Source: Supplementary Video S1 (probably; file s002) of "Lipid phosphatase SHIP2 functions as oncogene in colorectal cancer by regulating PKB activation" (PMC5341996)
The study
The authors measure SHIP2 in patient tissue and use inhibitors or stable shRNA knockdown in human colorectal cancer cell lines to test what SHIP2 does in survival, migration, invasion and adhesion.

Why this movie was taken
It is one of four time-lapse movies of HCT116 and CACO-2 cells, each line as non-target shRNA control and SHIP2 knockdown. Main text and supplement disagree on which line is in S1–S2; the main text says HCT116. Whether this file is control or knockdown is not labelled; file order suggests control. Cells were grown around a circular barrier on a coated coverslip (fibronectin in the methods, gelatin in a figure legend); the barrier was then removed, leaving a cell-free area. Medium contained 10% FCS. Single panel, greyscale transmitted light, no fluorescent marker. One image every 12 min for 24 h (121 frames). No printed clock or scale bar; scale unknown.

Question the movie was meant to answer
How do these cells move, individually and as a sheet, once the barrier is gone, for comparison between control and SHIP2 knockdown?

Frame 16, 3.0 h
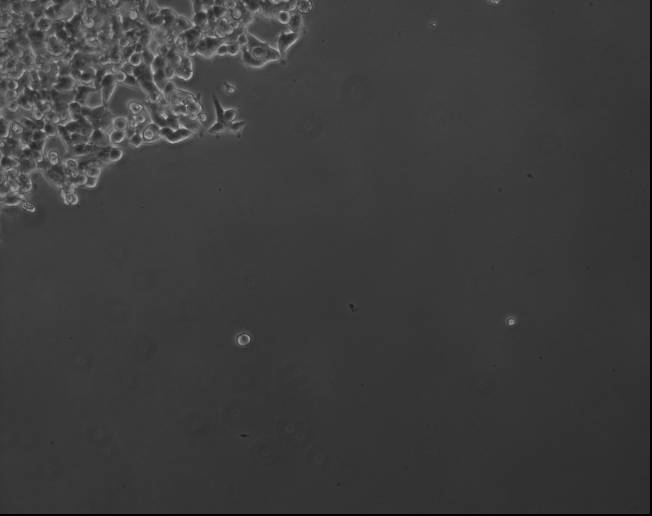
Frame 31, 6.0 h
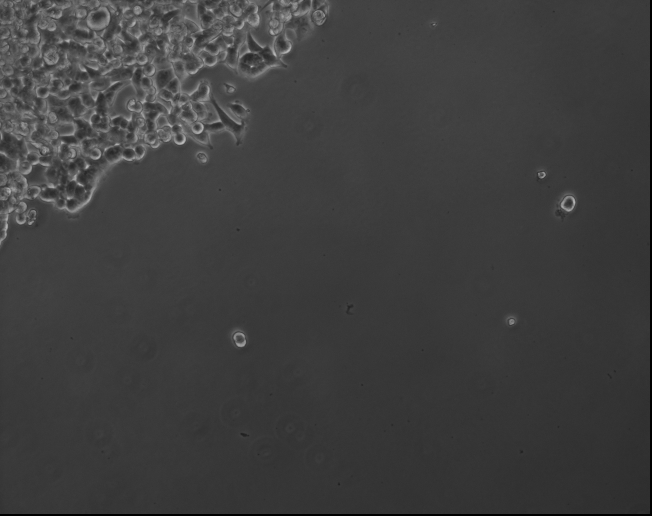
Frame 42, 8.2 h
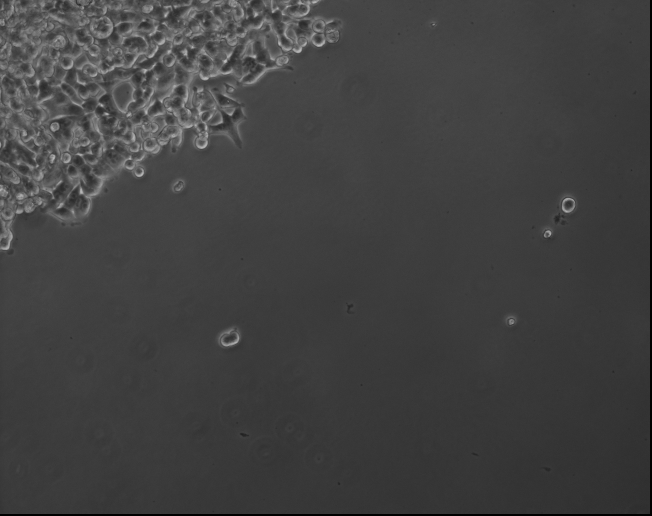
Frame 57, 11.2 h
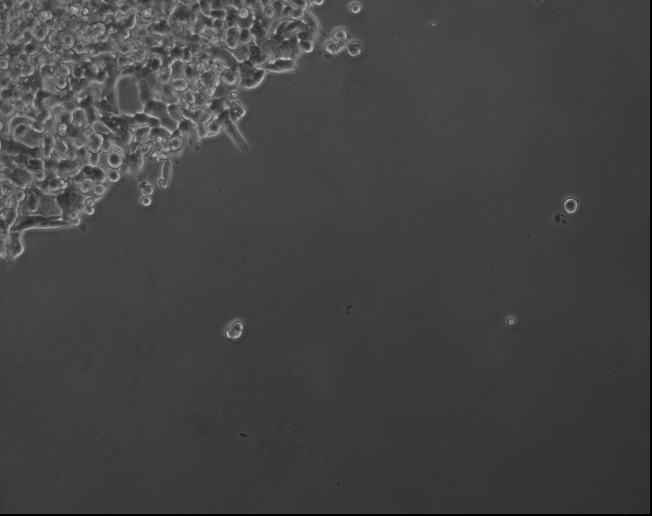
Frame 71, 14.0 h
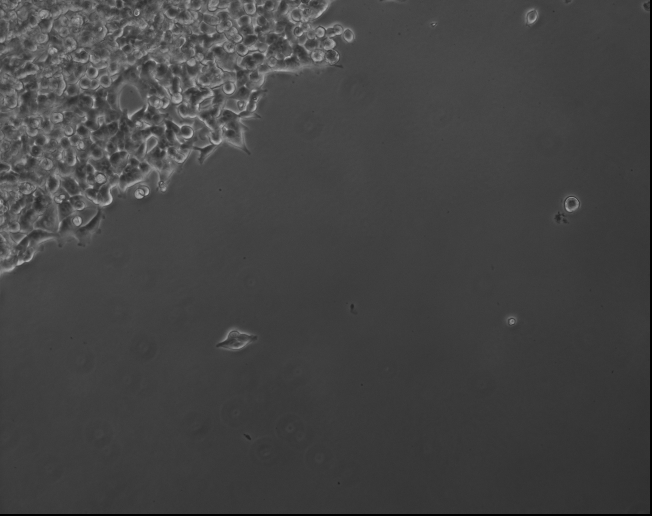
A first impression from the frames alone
A cell-free gap closes and reopens at almost the same fixed place while the front moves on. Seen: the gap is open for most of 2-15 h, is nearly covered by thin cell material by about 16-17 h, reopens by about 19.4 h and is a smooth, sharply rimmed oval or polygon at 24 h. By eye, its 24 h position overlaps its position at 8-11 h, well within a cell diameter, although the margin gained several diameters over the movie. Inference: if gaps were carried with the sheet, it should have moved outward. A fixed site suggests a patch of poor matrix, a persistent local tension or pressure centre, or a region where cells do not flow with the front. The smooth late rim also fits a fluid-filled lumen or dome, which some colorectal epithelia can form.

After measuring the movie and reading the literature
Two different gaps, not one that reopens
In one movie, a hole in a spreading sheet of colon cancer cells seemed to close and reopen in place, but tracking shows that it shifted outward and closed while a separate hole opened about two cell widths behind it.

The first reader saw a hole inside a spreading colony close at about 16-17 h and reopen at the same spot by 19.4 h, and proposed a fixed cause such as poor matrix or a tension centre. No test of cause is possible here: there is no matrix stain, force map or z-stack. What can be tested is whether it is one hole.

The end points are right. The hole is centred at (123, 94) px at 9 h and (124, 91) at 24 h, about 3 px apart, well within a cell diameter of roughly 13 px. Fixed dirt shows little drift, and the margin gained about 73 px between those times.

In between there are two holes. From 9 h the first shifts outward: (126, 95) at 11 h, (130, 99) at 14.2 h, (135, 100) at 16.2 h. A thin spreading cell overgrows its inner border while its outer border retreats. It is not gone at 17 h: a pale sliver reaches about (152, 106) by 18.2 h and shuts by about 18.8 h (read by hand). A second hole is open by 18.2 h at about (118, 94). In all three frames where both are open (92-94) they lie 30-36 px apart with a dark cell between them; a kymograph agrees. This meets the reader's own refutation test.

Some measurements cut the other way. Before 9 h the first hole did not move outward; its centroid shifted about 11 px inward. Afterwards it lagged the margin, and part of its shift is one-sided covering. Patch displacements nearby were mixed. So 'carried with the sheet' is too simple, and the reader was right that the hole did not keep up with the margin.

Why the second hole opened where the first had been is untested. Spread cells covered the site in between, which speaks against ground that cells cannot occupy but not against a weak bias. Other holes come and go in this colony and in s003, so coincidence is the simplest reading, though no chance probability was computed. None was seen in sampled frames of s004 and s005.

The second hole also holds shifting dark specks, far above open-area density in some frames and weakly so in others. An open well that traps debris fits; a closed lumen is not excluded.

The paper reports margin-cell tracks only. Holes that open, heal or persist are described for other epithelial layers. What is left is one more ordinary example.

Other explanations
1. Patch of poor matrix that biases opening. For: early and late positions overlap, and A lingered there for hours. Against: A left it and spread cells covered it. Not excluded without stained matrix. About 12%.
2. Local tension centre or flow divergence opening gaps at one place. For: B opens behind a dark cell that then moves outward (kymograph). Against or neutral: patch displacements small and mixed, too noisy to show or exclude divergence; n=1. About 15%.
3. Gap B is a fluid-filled lumen or dome (concerns what B is, not whether it is A). For: smooth bright rim, near-circular outline, growth, mobile specks retained. Against: clean interior, no visible roof cells, grey level within a few units of bare substrate; an open well among piled cells would also trap debris. About 15%; z-stacks needed.
4. Stage drift or spliced frames. Against: dirt stable, no cut in frame differences. Under 1%.
5. One gap split by a cell crossing it, so B is a remnant of A. Gap A does split into two lobes at frame 88, but the left lobe shrinks to a dot by 90-91 near (137-140, 99) and B then appears about 20 px further left, under a spread cell. About 4%.

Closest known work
Nearest, opened (passages): PMC13469578, a model of spontaneous holes in cell monolayers that also summarises MDCK experiments. Same: holes open spontaneously, can heal, and are short- or long-lived (about 7 h threshold). Differs: simulation and MDCK on soft gel, where stiff or high-friction substrates suppress holes; here a piled, free-edged colony on a coverslip. What is left as new is only an example in another, probably HCT116, colony.
PMC10690596 (passages opened): fluid-filled domes in highly confluent epithelia; bears only on the lumen rival.
Abstract only: PMC4309897, closure over non-adherent patches; PMC6110746, stress in followers behind the margin.
The HCT116 and gap searches found no report of fixed-site reopening; that is absence from a title and abstract search only.

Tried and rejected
Texture-only segmentation merged gap A with thin lamellae. Seeded intensity segmentation worked in sharp-gap frames (overlay checked) but failed at frames 36, 74 and 84-92; positions there were read from zoomed crops. Patch correlation of flow was noisy and mixed, and gives no support to a steady outward flow at the site. Whole-gap speck counts in a check include rim hits; only the central window with a matched null and the eye check are used. A whole-colony gap map, needed for a chance probability of the position overlap, was not made.

